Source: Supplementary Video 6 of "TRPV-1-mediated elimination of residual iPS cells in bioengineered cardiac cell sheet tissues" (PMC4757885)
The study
The authors culture human induced pluripotent stem (iPS) cells, and heart cells differentiated from them, at 37 °C or at higher temperatures, or with chemicals that activate the heat-sensitive ion channel TRPV-1. They ask how undifferentiated and differentiated cells respond, with a view to making heart tissue sheets for transplantation.

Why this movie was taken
It is a later follow-up of heat-treated cells. Human iPS cell-derived cardiomyocytes in a culture dish were kept at 42 °C for 2 days and filmed 1 week after this transient culture. A companion movie shows cells kept at 37 °C instead. This is a single panel of what looks like phase-contrast imaging, with no fluorescent marker; grey levels show cell outlines and internal texture, not a particular protein. The original magnification is ×10. No scale bar or clock is printed, and the frame interval is not stated. It is not stated whether this preparation was purified, so other cell types may be present.

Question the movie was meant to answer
What is the condition and activity of these cells 1 week after the 42 °C period?

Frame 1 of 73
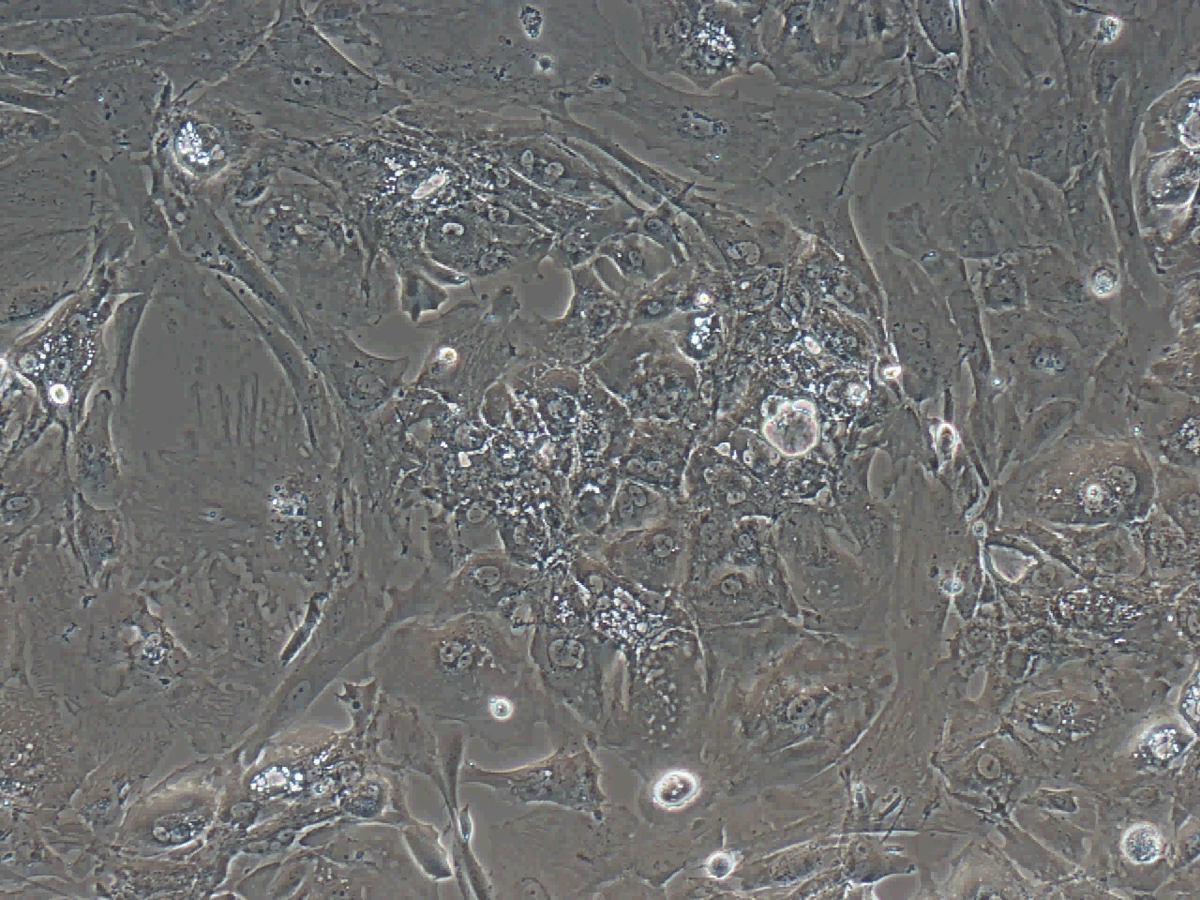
Human iPS-derived cardiomyocytes make a sheet that can beat on its own. In such cells generally, spontaneous depolarisation opens calcium channels, calcium release from the sarcoplasmic reticulum makes the sarcomeres shorten, and gap junctions pass the excitation to neighbours. Two days at 42 °C challenges this machinery by unfolding proteins and loading chaperones and mitochondria. The movie asks whether the cells that came through can still contract a week later; a single frame cannot show beating.

The culture has largely remained attached and spread. A central patch of closely packed polygonal cells, many with clear oval nuclei and nucleoli, is bordered by very broad, thin cells and long spindle-shaped ones. The packed cells are plausible cardiomyocytes, and the thin or spindle cells may be fibroblast-like, but shape alone cannot settle identity. Straight streaks in one broad cell are probably actin bundles, suggesting firm adhesion and tension.

Some cells show wear: bright granules crowd around nuclei, probably lipid droplets or vacuoles and lysosomes, and a few rounded, bright cells look loosely attached or dying. Small cell-free gaps remain. These could be late effects of heat or ordinary features of long culture, which only the 37 °C companion could help separate.

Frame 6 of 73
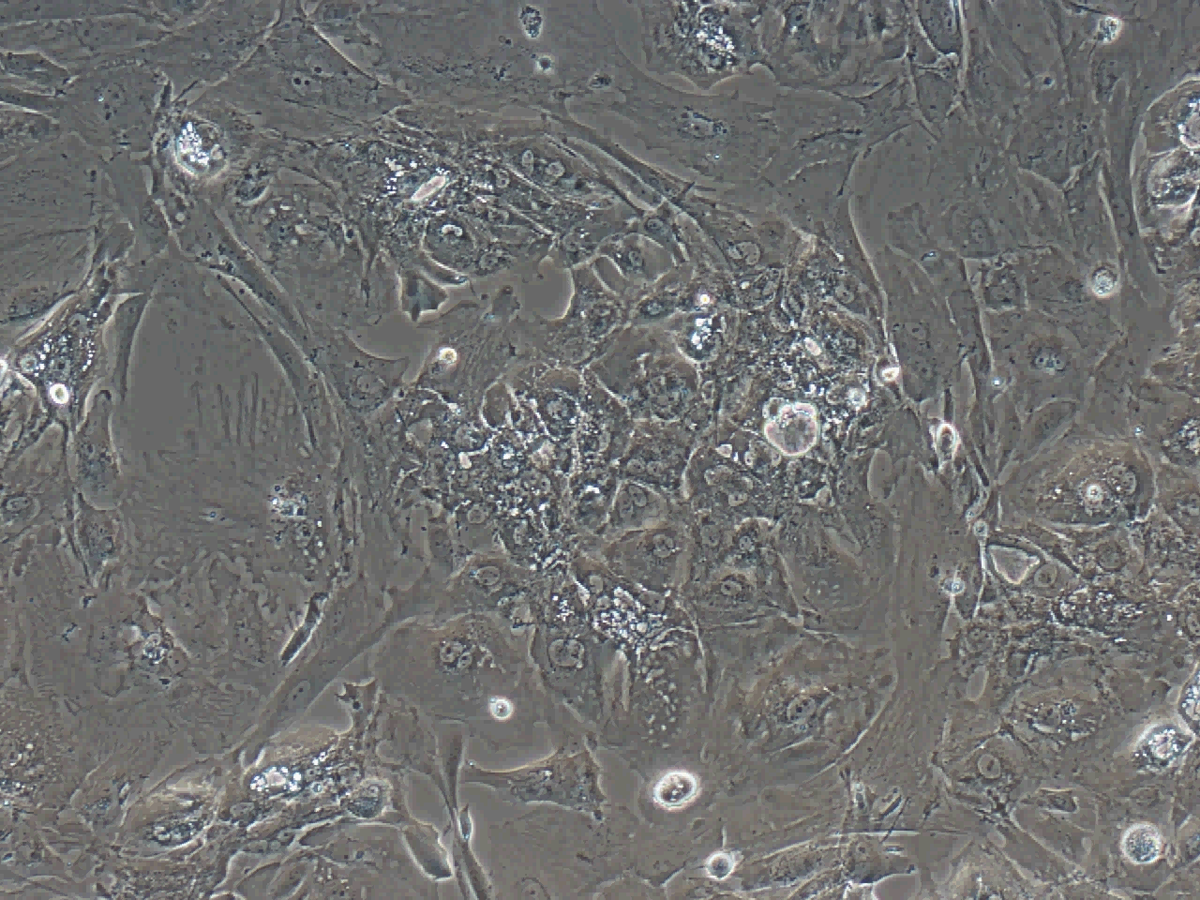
Cells in several parts of the sheet begin to contract together, the first sign that excitation-contraction machinery still works after the heat. They rest through frame 4, stir faintly at frame 5, and by frame 6 are strongly shortened. Granular cells beside the small triangular gap pull on their surroundings, so the gap widens, the strands below it draw together and the round nucleus next to it stands out. The packed central patch moves by a similar distance, and granular groups above the patch and near the lower-left edge shift in the same frame.

A change this abrupt after a quiet period suits a twitch, probably calcium released onto sarcomeres, better than crawling. The broad thin cell with stress-fibre-like streaks holds position, which argues against movement of the whole dish. Onset in separate groups within about a frame hints at electrical coupling, though these frames cannot time any spread. Relaxation and repetition are still needed to establish beating.

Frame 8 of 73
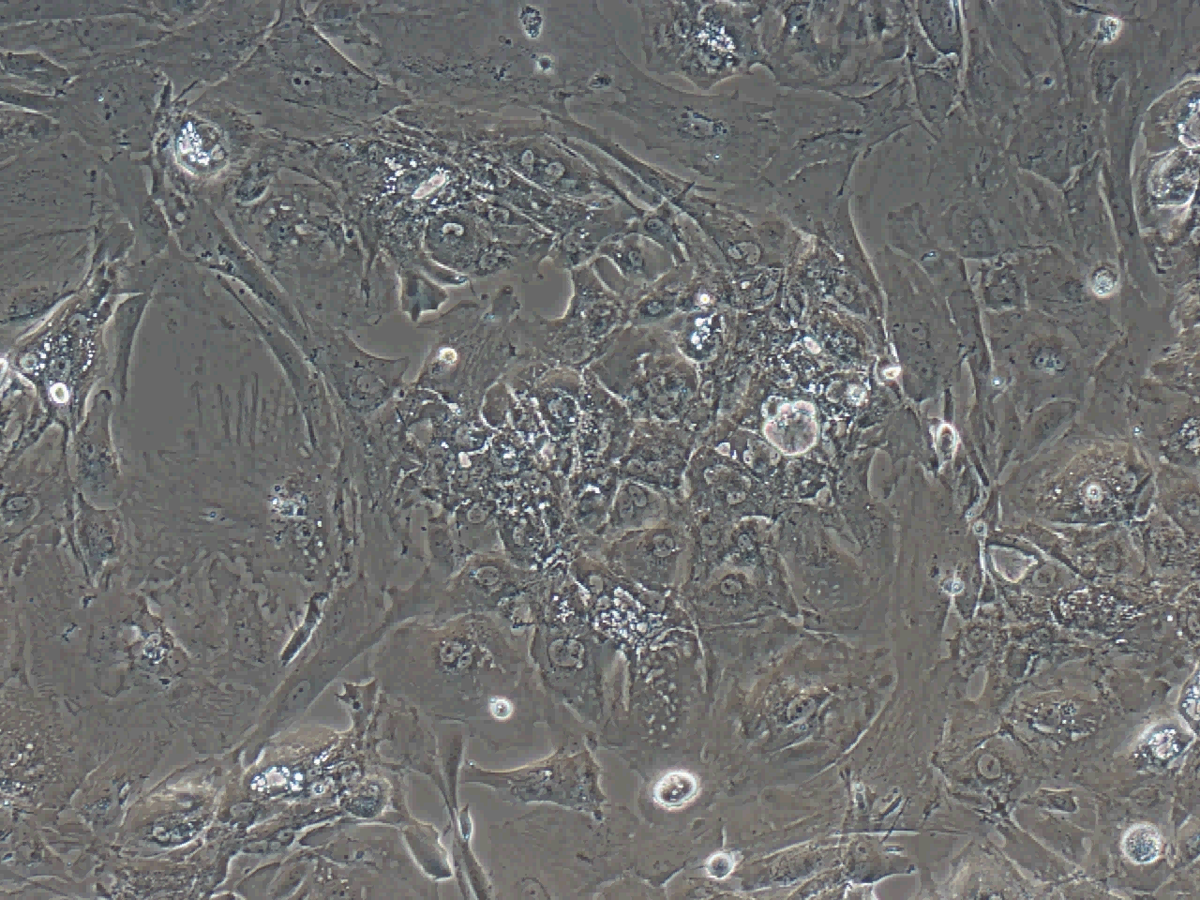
Most of the contracting cells have now let go, as expected if cardiomyocytes pump calcium back into the sarcoplasmic reticulum and their sarcomeres lengthen; neither step is visible here. The sheet is still fully pulled in at frame 7. By frame 8 the gap has narrowed again, the strands below it have spread apart, and the granular cell beneath has moved most of the way back. The central patch and the granular cells near the lower-left edge return just as far in the same frame.

The large granular cell above the gap is the exception: it has folded a dark crease beside its nucleus and still holds much of it while its neighbours relax. It may contract or relax more slowly, or its thin edge may buckle as tension shifts. A pull followed by such quick release fits a twitch better than crawling or slow retraction. The broad thin cell with stress-fibre-like streaks stays in place. This supports one nearly complete contraction-relaxation cycle; a second twitch would be needed to show beating.

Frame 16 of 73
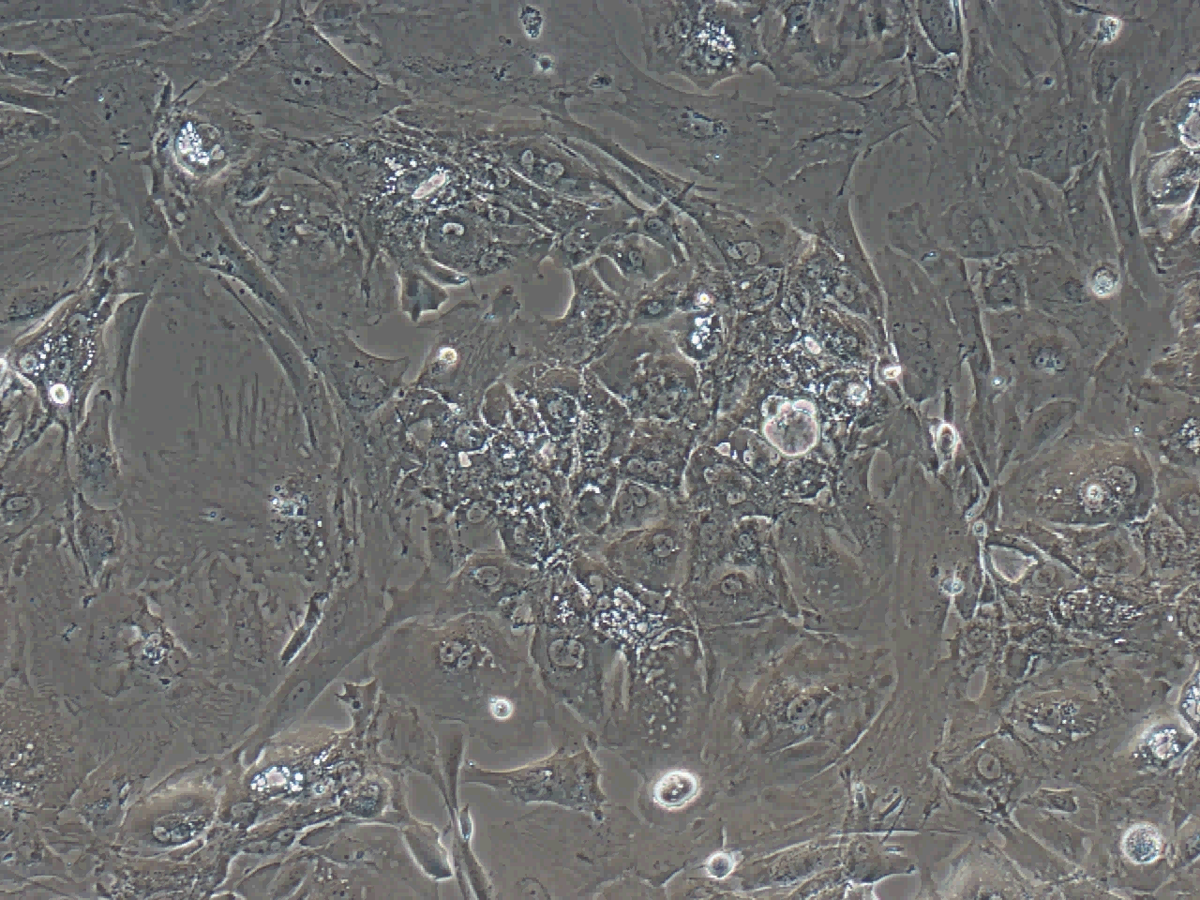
The contracting cells finish relaxing and then rest, which is what a heart cell does between beats once cytosolic calcium has fallen and the myosin heads have let go of actin. Most of the remaining change comes just after frame 8, in the large granular cell beside the triangular gap, which loses its crease and settles into a broader, smoother shape with a clear oval nucleus. From about frame 11 to 16, the cells in the gap region, the central patch and the lower-left group barely move.

The twitch therefore looks complete, followed by a pause longer than the contraction itself. Cells pulling by slow actomyosin tension would not normally recover so fast and then stop. The pause probably reflects slow pacemaker depolarisation toward the next threshold, though voltage is not visible and no second twitch has come yet.

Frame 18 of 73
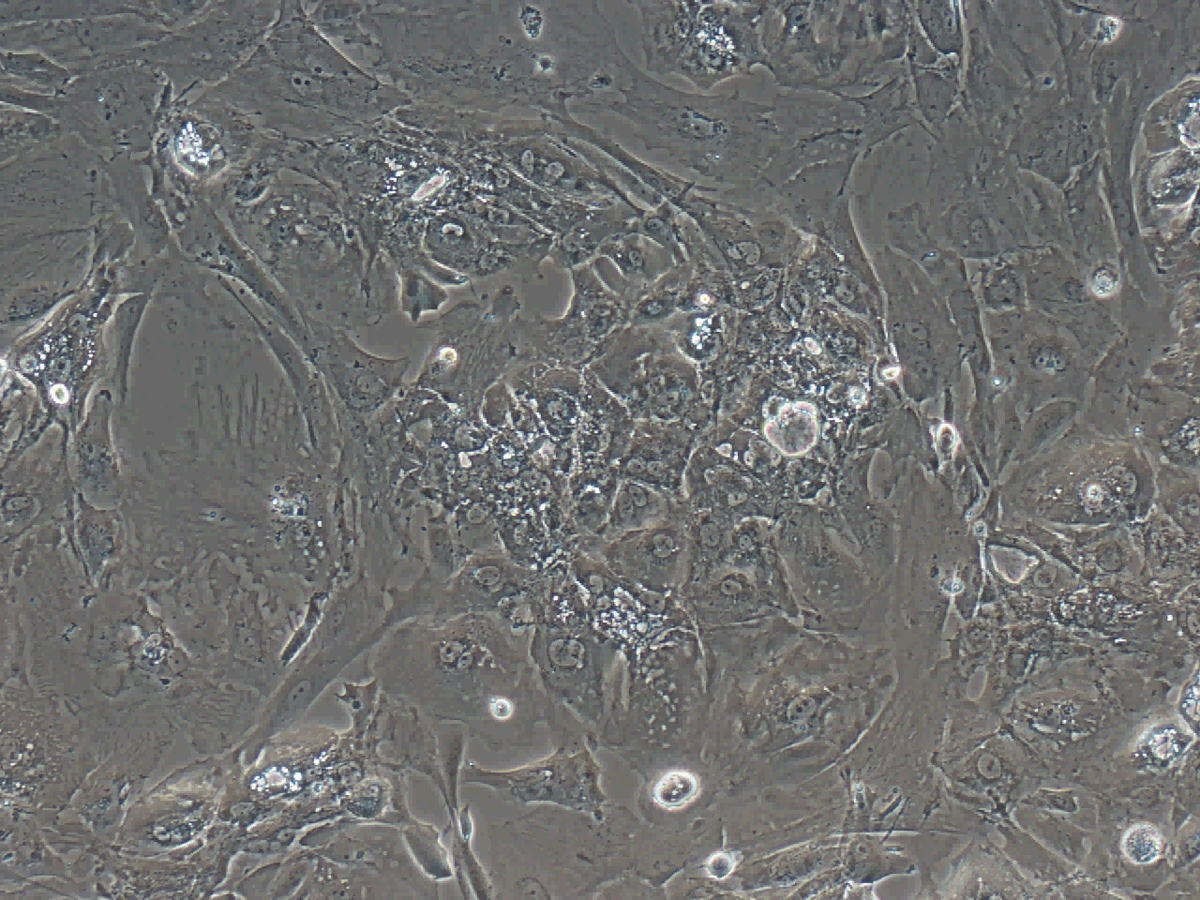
The sheet starts a second contraction after the rest, which makes this repeated activity and not a single twitch. Still at frame 17, the cells have covered about a third to a half of a full pull by frame 18. In the central patch the granular cells shift, and the lobed, rounded cell embedded there, probably vacuolated or dying, is carried along and pressed flatter along its upper edge. It is probably a passive marker, nudged by cells pulling beneath or beside it.

The cells around the triangular gap join in the same frame: the gap widens, the strands below it begin to draw together and the granular cell beneath shifts toward it. Granular groups above the patch and near the lower-left edge move too, while the broad thin cell with stress-fibre-like streaks stays still. The same cells pulling along the same directions, about 12 to 13 frames after the first onset, fits a fresh depolarisation releasing calcium onto the sarcomeres. Recovery has yet to appear.

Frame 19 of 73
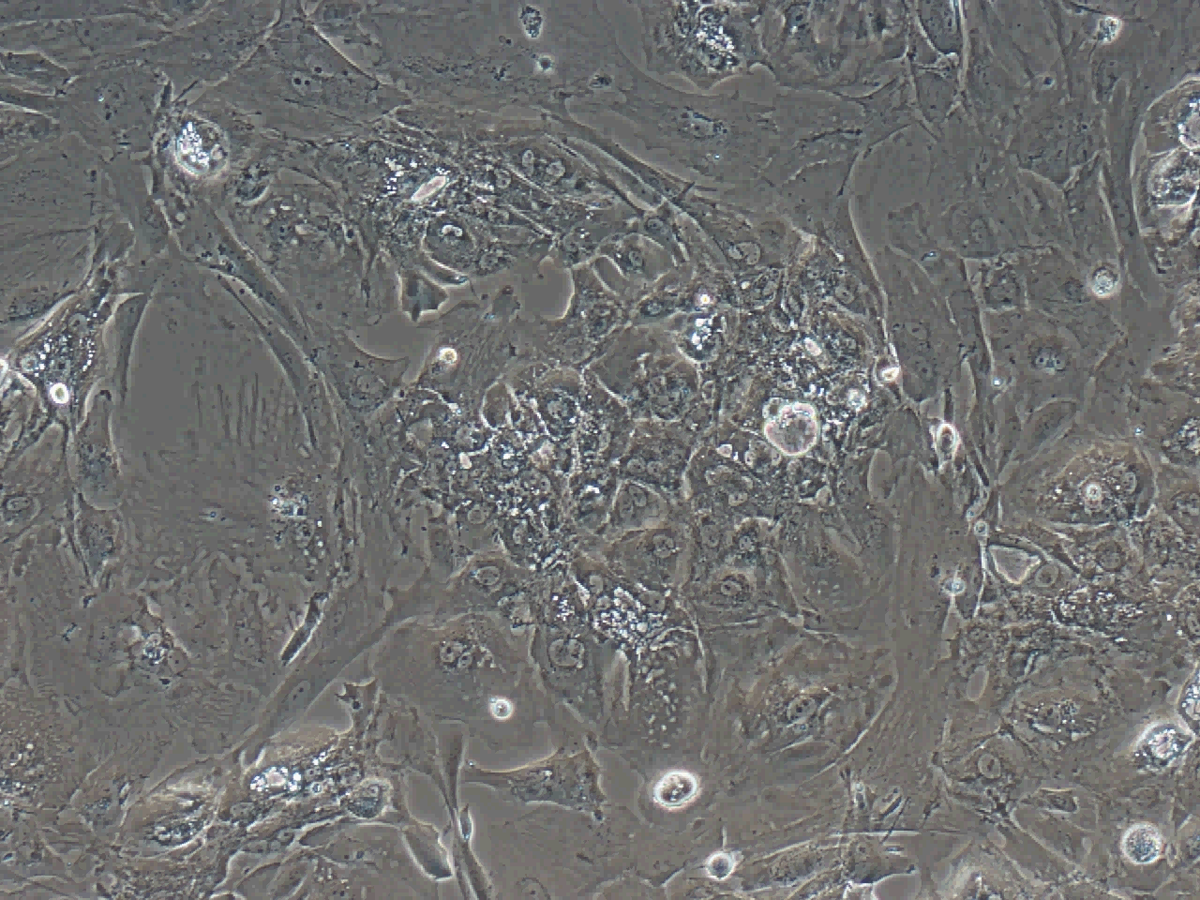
The second contraction reaches about its fullest extent across the sheet, with calcium probably at its most effective and the most myosin heads bound to actin. Around the triangular gap, the corner facing the granular cells is drawn toward them, the strands below have closed together, and the round nucleus beside the gap is pulled along and stands out sharply. The large granular cell above the gap becomes coarser as its granules and nucleus gather.

The central patch, the groups above it and near the lower-left edge, and the granule-filled rounded cell far to the left are also displaced most in this frame. These groups move together, which fits gap-junction coupling, although neighbours may be tugged passively. The pull returns about 12 to 13 frames after the first, along the same directions, which fits intrinsic pacing. The broad cell with stress-fibre-like streaks stays still, so the whole dish has not moved. Release must follow to complete the beat.

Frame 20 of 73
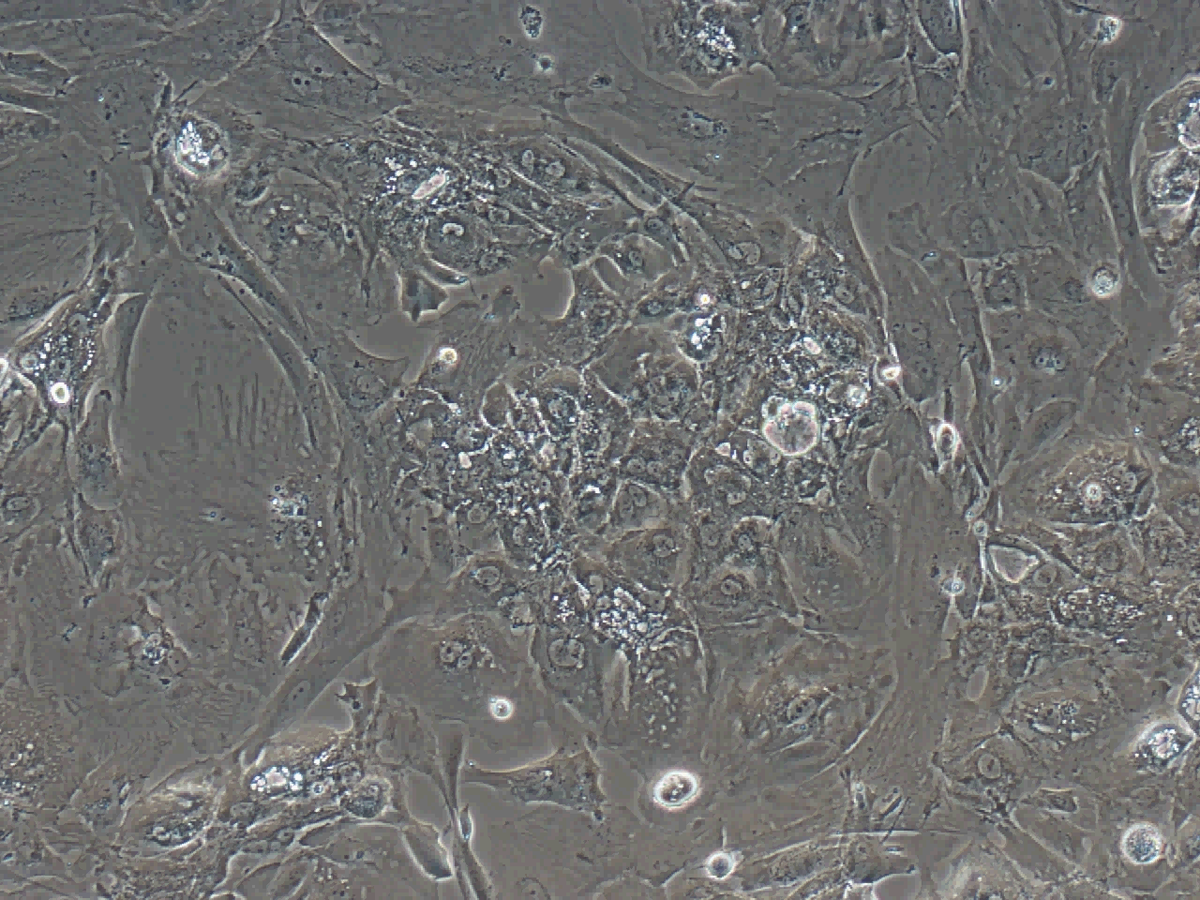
The heart cells that came through the heat period are already letting go of their second pull, probably as calcium is taken back up and myosin detaches. The triangular gap narrows, the strands below it fan apart again, and the granular cell beneath spreads back toward its resting oval. The displacement of the gap cells falls to about a quarter of its peak, and that of the central patch to about a third. The lobed rounded cell in the patch regains the notch along its top, so that notch is its resting shape.

The large granular cell above the gap again runs late: its far edge is drawn in and a dark crease opens beside its nucleus while its neighbours relax. It did the same at the end of the first beat, so the lag probably belongs to this cell. It may contract more slowly, or its thin edge may buckle as neighbouring tension falls. The broad cell with stress-fibre-like streaks stays still.

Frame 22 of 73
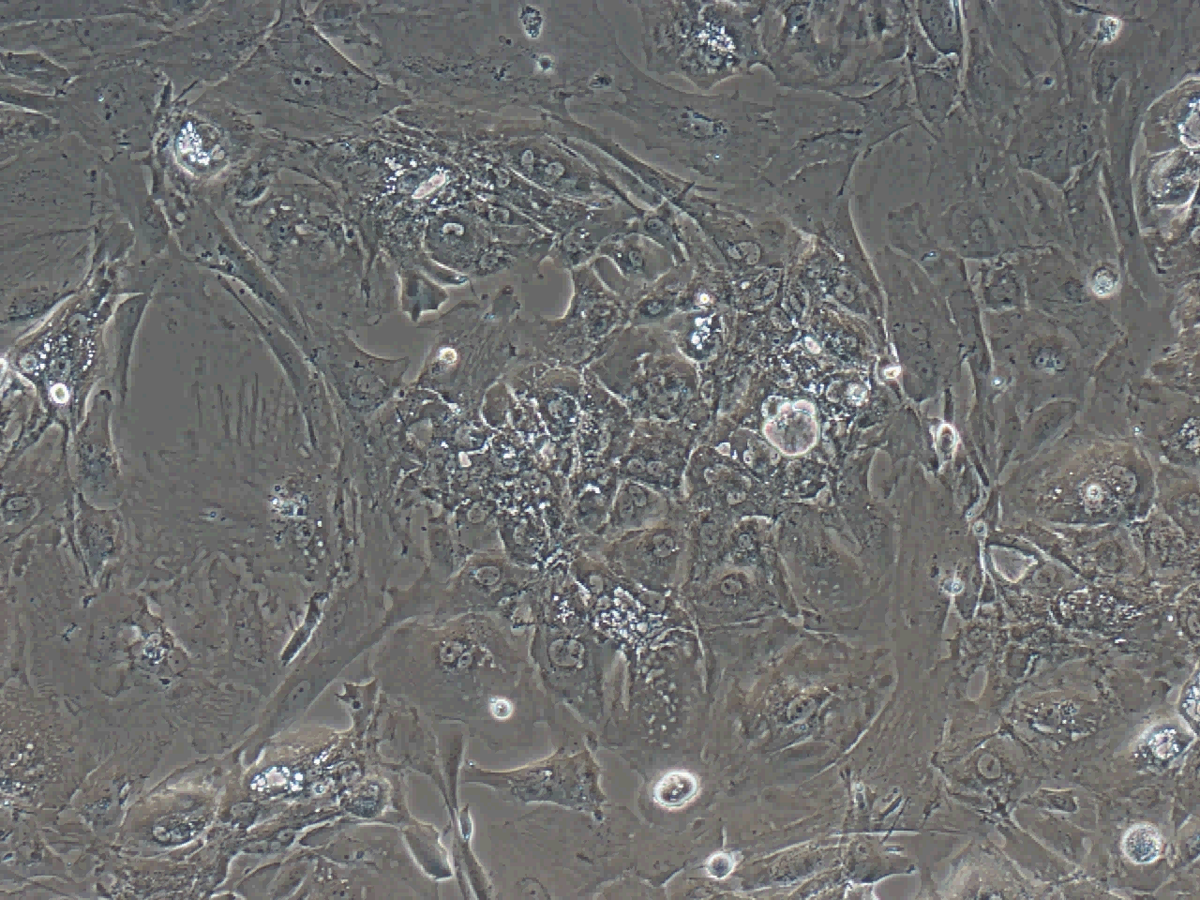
The sheet has completed its second relaxation, so probable cardiomyocytes have contracted, released, rested, then contracted and released again: good evidence of repeated spontaneous beating one week after the heat. Most cells are nearly back by frame 21. The large granular cell above the triangular gap, still creased then, broadens by frame 22 and regains its smooth border and clear oval nucleus. The granular cell below the gap, the lobed rounded cell and the granular cells near the lower-left edge are all at rest too.

Reuptake of calcium by the sarcoplasmic reticulum, letting myosin detach, probably drives this release. Its similar timing in separated groups fits electrical coupling, though the frames cannot exclude passive tugging. The two pulls began about 12 to 13 frames apart, consistent with intrinsic pacing, but a single interval cannot establish regularity.

